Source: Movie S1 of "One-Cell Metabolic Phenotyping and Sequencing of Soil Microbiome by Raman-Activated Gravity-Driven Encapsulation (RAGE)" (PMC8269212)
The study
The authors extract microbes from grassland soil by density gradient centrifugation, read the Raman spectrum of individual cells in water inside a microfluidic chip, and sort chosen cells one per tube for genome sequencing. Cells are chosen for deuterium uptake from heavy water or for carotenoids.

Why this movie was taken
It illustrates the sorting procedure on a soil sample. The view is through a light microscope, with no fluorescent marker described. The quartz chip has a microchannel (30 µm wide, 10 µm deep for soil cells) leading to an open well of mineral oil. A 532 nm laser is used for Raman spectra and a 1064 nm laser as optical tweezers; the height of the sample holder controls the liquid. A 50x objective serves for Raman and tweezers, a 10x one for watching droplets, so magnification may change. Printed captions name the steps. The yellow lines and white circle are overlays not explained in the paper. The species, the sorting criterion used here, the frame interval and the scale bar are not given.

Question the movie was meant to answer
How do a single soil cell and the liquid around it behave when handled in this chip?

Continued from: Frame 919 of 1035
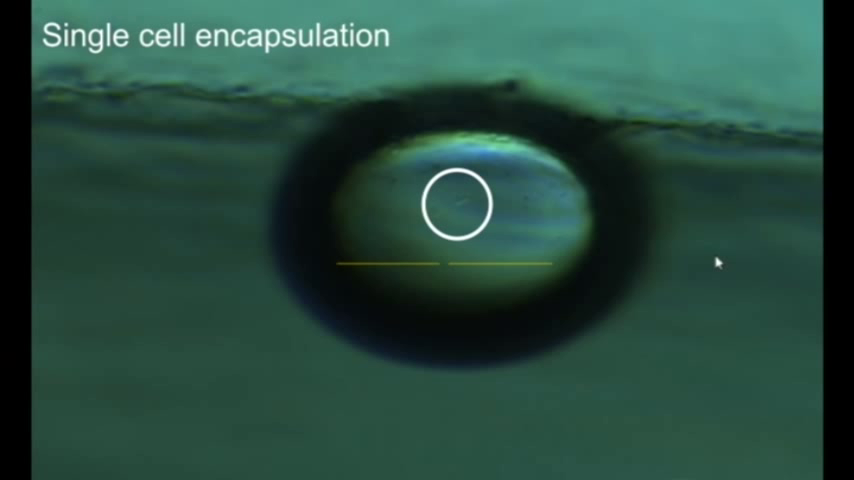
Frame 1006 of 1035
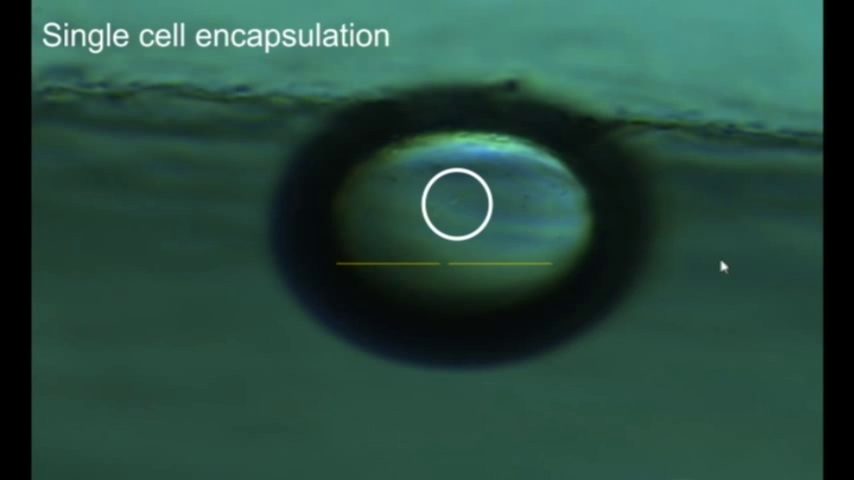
The probable cell keeps drifting and turning within about a micrometre near the droplet's centre, and the droplet holding it does not visibly change. The body swings back from its flat tilt toward a diagonal and its centre moves about 0.7 µm, if the channel is 30 µm wide, while droplet rim and edge debris stay fixed. Just before the end it abruptly looks about 40 per cent shorter. A rod tipping partly toward the viewer would look this way, but the contrast is too low to exclude partial defocus or compression.

Reversing both its turn and its sideways drift suits Brownian motion and gives no sign of swimming. If playback is near real time, a free bacterium of this size would probably roam farther over these frames, so its restricted wandering favours a cell slowed beside a surface or loosely tethered to the quartz or the water-oil interface.

The water-oil interface keeps its outline, with no detectable shrinkage or merging, so the contents remain isolated from the soil community. Viability and single occupancy are still unproven.

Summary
Soil bacteria and debris lie in a water-filled quartz microchannel, most of them apparently resting on or stuck to the quartz (frames 1–70). One loosely held, rod-like body jumps about 2 µm into the 1064 nm trap and becomes a compact dot that stays put while its neighbours move with the chip (about 89–118), probably a rod turned upright. A title card reports the Raman reading (124), but no spectrum is shown. The dot is present afterwards (196), and the trap carries it roughly 75 µm away from its neighbours if the channel is 30 µm wide (by 322). At 349 it lies down as a rod before any flow starts; then advancing water carries it to the outlet. Near 413 the water surges out, and by 415 the front has recoiled into the channel, the probable moment of droplet break-off; a slower retreat follows (about 435–455). A closed droplet, about 35 to 45 µm across and probably round in a stretched movie image, then sits in oil at the outlet (478–502) and stays stable to 1006. A faint body appears inside (from about 691), travels with the droplet (772), then turns and wanders within about a micrometre (789–1006). The frame interval is not given, so no rates can be stated.

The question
The movie answers it partly. It shows clearly that one particle can be held while its neighbours slide past (118, 322), then released into flow behind a water-oil meniscus (349–413). Viscosity and trapping force govern the cell, with no sign of swimming. Interfacial tension keeps the detached water as a stable, closed compartment (502–1006). The link between these stages is weaker: the break is out of view and a cut in the movie could hide time there, so the continuity of one cell from trap to droplet is inferred. Support comes from the rod's similar length, about 2 µm, before and after, and from its forward leap in the surge. Many fixed specks within the droplet's outline (569, 581) leave single occupancy open. The ringed body's metabolism and viability also remain unproven, because no spectrum, culture or sequence is shown.

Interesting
1. Most bodies stay fixed to the quartz, one resists flow near the meniscus, and the captured cell was loose enough to be pulled in from about 2 µm away. Sorting might therefore favour weakly adhesive cells. Adhesion is likely; the bias is a guess. Test it by comparing sequenced sorted cells with the whole extract, on coated and bare quartz.

2. The trapped rod stands upright and lies down again on release, before flow begins. Fairly sure: rod-shaped bacteria orient along a single stationary trap, and in E. coli survival was lower in that orientation than when held flat [PMC6911073]. Orientation could also change which part of a long cell the Raman focus samples, and hence its apparent deuterium or carotenoid signal. Test it by recording spectra and regrowth of known rods of different lengths, upright and lying flat.

3. The enclosed body turns and drifts but stays within about a micrometre, suggesting a cell slowed beside a surface or loosely tethered. Low to moderate confidence, since contrast is poor and playback speed unknown. Attachment to the interface could cause cell loss during transfer or affect lysis. Test it by timed tracking of membrane-stained cells through the droplet's depth, with and without surfactant, then measuring genome recovery.

